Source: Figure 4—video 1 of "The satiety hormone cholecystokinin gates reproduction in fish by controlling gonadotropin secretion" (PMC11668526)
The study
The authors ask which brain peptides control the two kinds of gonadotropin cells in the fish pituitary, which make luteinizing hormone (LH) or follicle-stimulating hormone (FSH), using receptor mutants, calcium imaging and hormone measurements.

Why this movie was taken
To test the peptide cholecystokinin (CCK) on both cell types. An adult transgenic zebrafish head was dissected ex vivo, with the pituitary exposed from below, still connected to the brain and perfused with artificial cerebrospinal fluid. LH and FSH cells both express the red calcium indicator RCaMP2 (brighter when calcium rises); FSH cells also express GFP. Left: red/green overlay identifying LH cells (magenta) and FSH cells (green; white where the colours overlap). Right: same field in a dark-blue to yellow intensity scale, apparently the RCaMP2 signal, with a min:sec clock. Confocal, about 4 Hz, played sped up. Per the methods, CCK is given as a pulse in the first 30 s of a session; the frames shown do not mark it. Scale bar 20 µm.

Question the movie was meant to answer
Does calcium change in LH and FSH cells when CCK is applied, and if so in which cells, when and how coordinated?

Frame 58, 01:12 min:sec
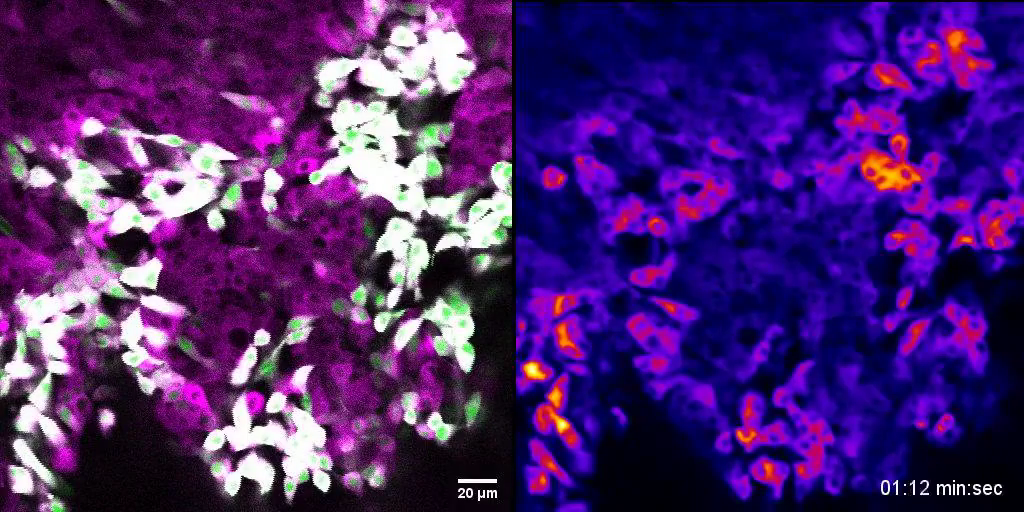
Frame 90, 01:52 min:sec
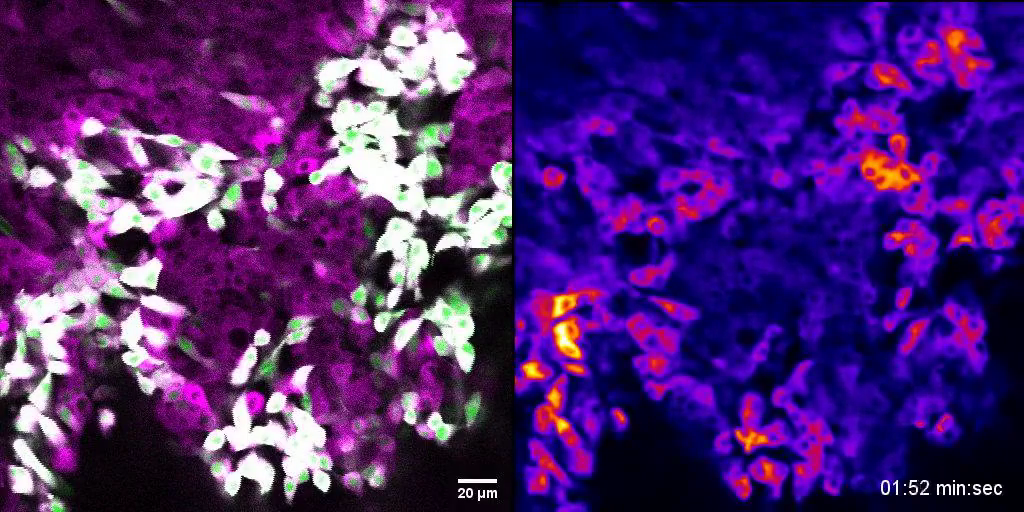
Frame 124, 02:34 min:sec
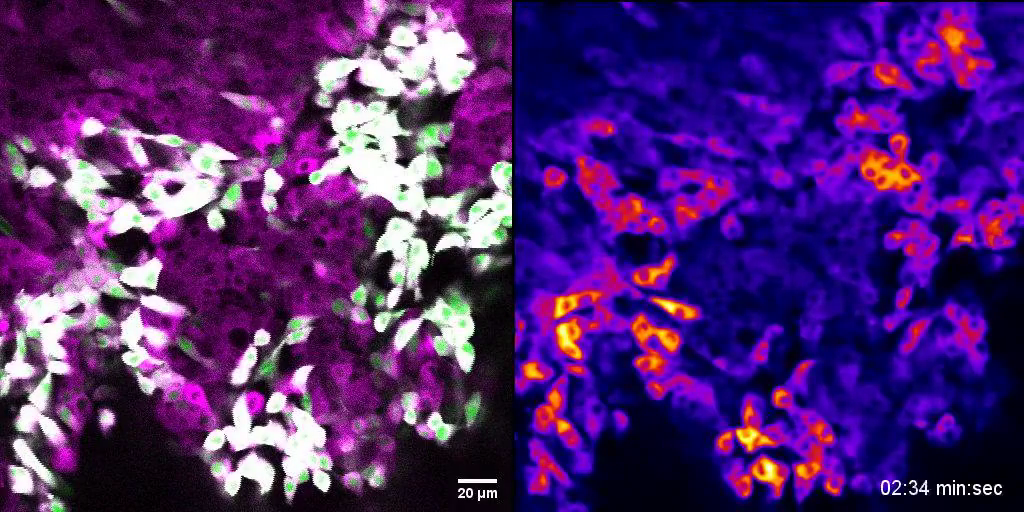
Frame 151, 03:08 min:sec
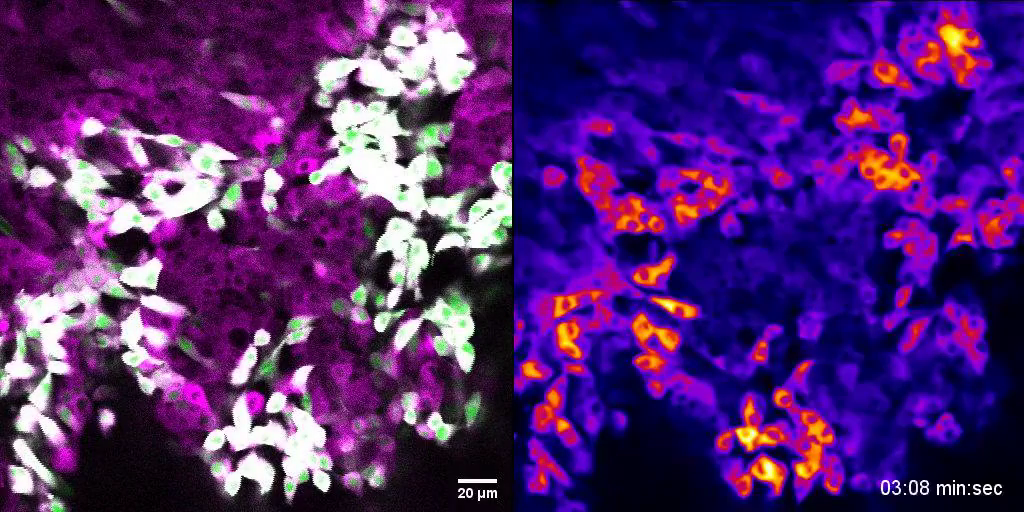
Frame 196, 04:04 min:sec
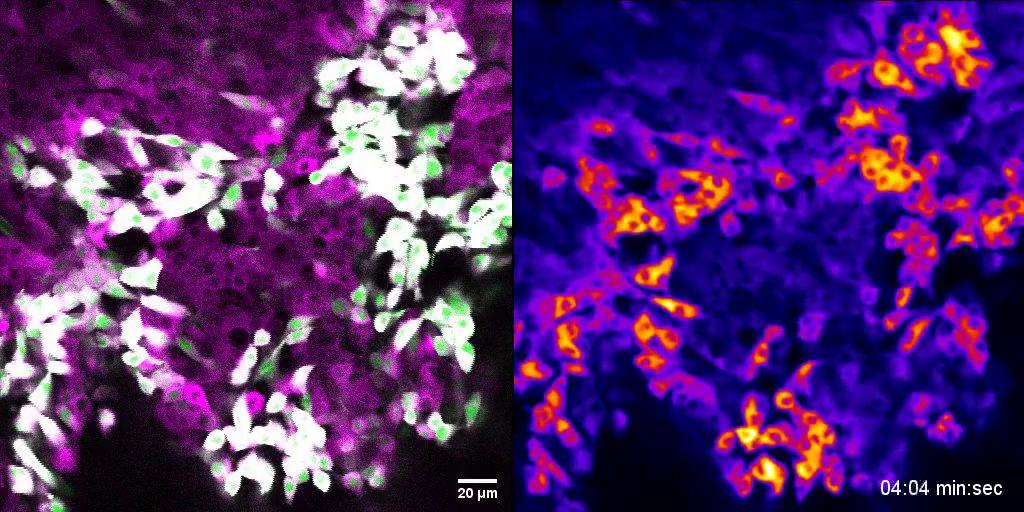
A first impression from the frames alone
A small minority of apparent LH cells responds on the strand's early timetable while the sheet stays silent. Seen: about six dim GFP-negative cells begin rising from about 01:30, reach roughly 1.6- to 2.2-fold, and mostly fall back while FSH cells stay high. Adjacent LH sheet cells do not follow. Established: LH cells are described as gap-junction coupled, so isolated responders are unexpected. Inference: they may be bihormonal gonadotropes, LH cells with CCK receptors, LH cells driven locally by FSH cells, or weak-GFP FSH cells.

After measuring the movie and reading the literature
A few dim LH-like cells respond briefly to CCK
In one zebrafish pituitary given the peptide CCK, ten dim cells with little FSH marker rose and fell once while the LH cell sheet stayed quiet, but six carry enough marker to be probable FSH cells and only three lack it clearly, too few to show that LH cells responded to CCK.

Two tests came out against the strong form of this finding. Strictly GFP-low cells show long calcium events in 4 of 57 cells here and 2 of 78 in basal movies, p=0.24. A permutation test without a chosen region finds no clustering of early GFP-low responders, p=0.97, although a region picked from the map gave p=3e-4. No other CCK movie exists, and this one has no pre-CCK segment.

What is seen is still a real event. After inverting the colour scale, ten dim low-GFP regions start at 88 to 124 s, peak at 1.6- to 2.3-fold and by 300 s keep a median 17% of their rise, against 92% in 112 responding FSH cells. The ten were picked as responders, so that contrast is descriptive. Onsets of long events bunch in time: 7 of 9 cells within 25 s, and 3 of 4 among the GFP-low cells, p=0.025. Drift is small and the central LH sheet is flat then.

Six of the ten have GFP above crosstalk expectation or overlap GFP-bright pixels. In the upper sheet, response strength tracks GFP (Spearman 0.69, n=27). These six are best read as weakly labelled or out-of-focus FSH cells, a refutation condition the first reader named. Three have no GFP excess and one is borderline. The three are the only clear LH candidates. One is compact; around the other two the rise is diffuse. Nearby FSH cells start earlier and also partly decline, so timing and fall-back may be regional.

Spontaneous activity remains a serious rival: most LH cells are active at rest, simple peaks are as common in basal movies, and some cells here fire again late. Against it, basal LH events are reported as seconds long, and stimulated ones as up to about 100 s.

The source paper already reports that a variable share of LH cells responds to CCK, with direct or indirect routes suggested, and plots a slight mean LH rise in a CCK session. A later zebrafish paper attributes that variability to bihormonal cells. What is left is small: three GFP-low cells with a brief shared rise in a fish labelled 'only FSH cells responding', where the plotted LH dots appear to miss the lower-left patch. Cause, receptor, coupling and hormone content are untested.

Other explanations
- Light from bright FSH cells in or out of plane. For: low-GFP rings also rise and the left-sheet response is diffuse. Against: (229,34) is compact, and correlates only 0.39 with nearby FSH. About 20% for the three GFP-low cells.
- Spontaneous LH activity. For: G<20 long-event rate is not significantly above basal, p=0.24; simple peaks are as common in basal; second events occur at 360-560 s; the paper reports synchronised groups of 2-14 cells and 60-100% of LH cells active at rest. Against: the paper's basal LH events have 2-8.8 s half-width, and onsets here cluster in time (p=0.025 for 3 of 4). About 20%.
- Bihormonal cells. For: lhb/fshb cells with enriched cckbrb are reported in zebrafish. Against: three cells show no FSH:GFP. No marker tests it. About 10-15%.
- FSH cells with silent GFP transgene: possible because RCaMP and GFP are separate transgenes. About 10%.
- Motion, bleaching or display artefact: drift at most 0.3 px, flat centre sheet, raw colours agree. Under 3%.

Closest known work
- PMC11668526 (source; opened): nearest. Same phenomenon, a variable LH minority responding to CCK. Left as new: only the brief shared transient in three GFP-low cells of one fish, and the weak-GFP caveat for six others.
- PMC13275923 (opened, passages): cckbrb in a bi-hormonal zebrafish subpopulation, and it already reads the source paper's variable LH responses that way. No cell-level calcium in the passages read.
- PMC8234412 (opened, passages): tilapia cckr very high in FSH cells, also up in LH cells. Expression only.
- PMC11211334 (opened, passages): medaka LH cells give no calcium response to CCK. Opposite result, other species.
- PMC4815020 (opened, passages): LH cells form a continuous network, yet dye labelled at most 4 cells, so local responders are not surprising.
- PMC11565244 (opened, passages): zebrafish cckbr enriched in FSH gonadotropes; each type carries low levels of the other subunit.
- PMC12574605 (opened, passages): tilapia Cck favours FSH; no single-cell LH subset in passages read.

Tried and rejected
- Lateral clustering as a general claim: withdrawn. The post-hoc regional test gave p=3e-4, the region-free permutation p=0.97 and leftward bias p=0.057.
- More long events than basal in strictly GFP-low cells: not shown, 4/57 against 2/78, p=0.24.
- Pure artefact: rejected.
- Scattered upper-sheet LH responders: three of the four examined have GFP excess, the fourth is borderline.
- (202,127), 3.03x: excluded, 5 um from bright GFP.
- (102,5), 1.41x: excluded, edge-column artefact.
- (87,234), 1.42x, a GFP-low responder on the right side: brief and marginal; counted against lateral clustering.
- (207,81), long event at 498 s, and late repeats at 360-560 s: do not fit a single CCK-timed response.
Cannot be run: a before-CCK segment of this fish, hormone or receptor staining, dye coupling, a second CCK movie.

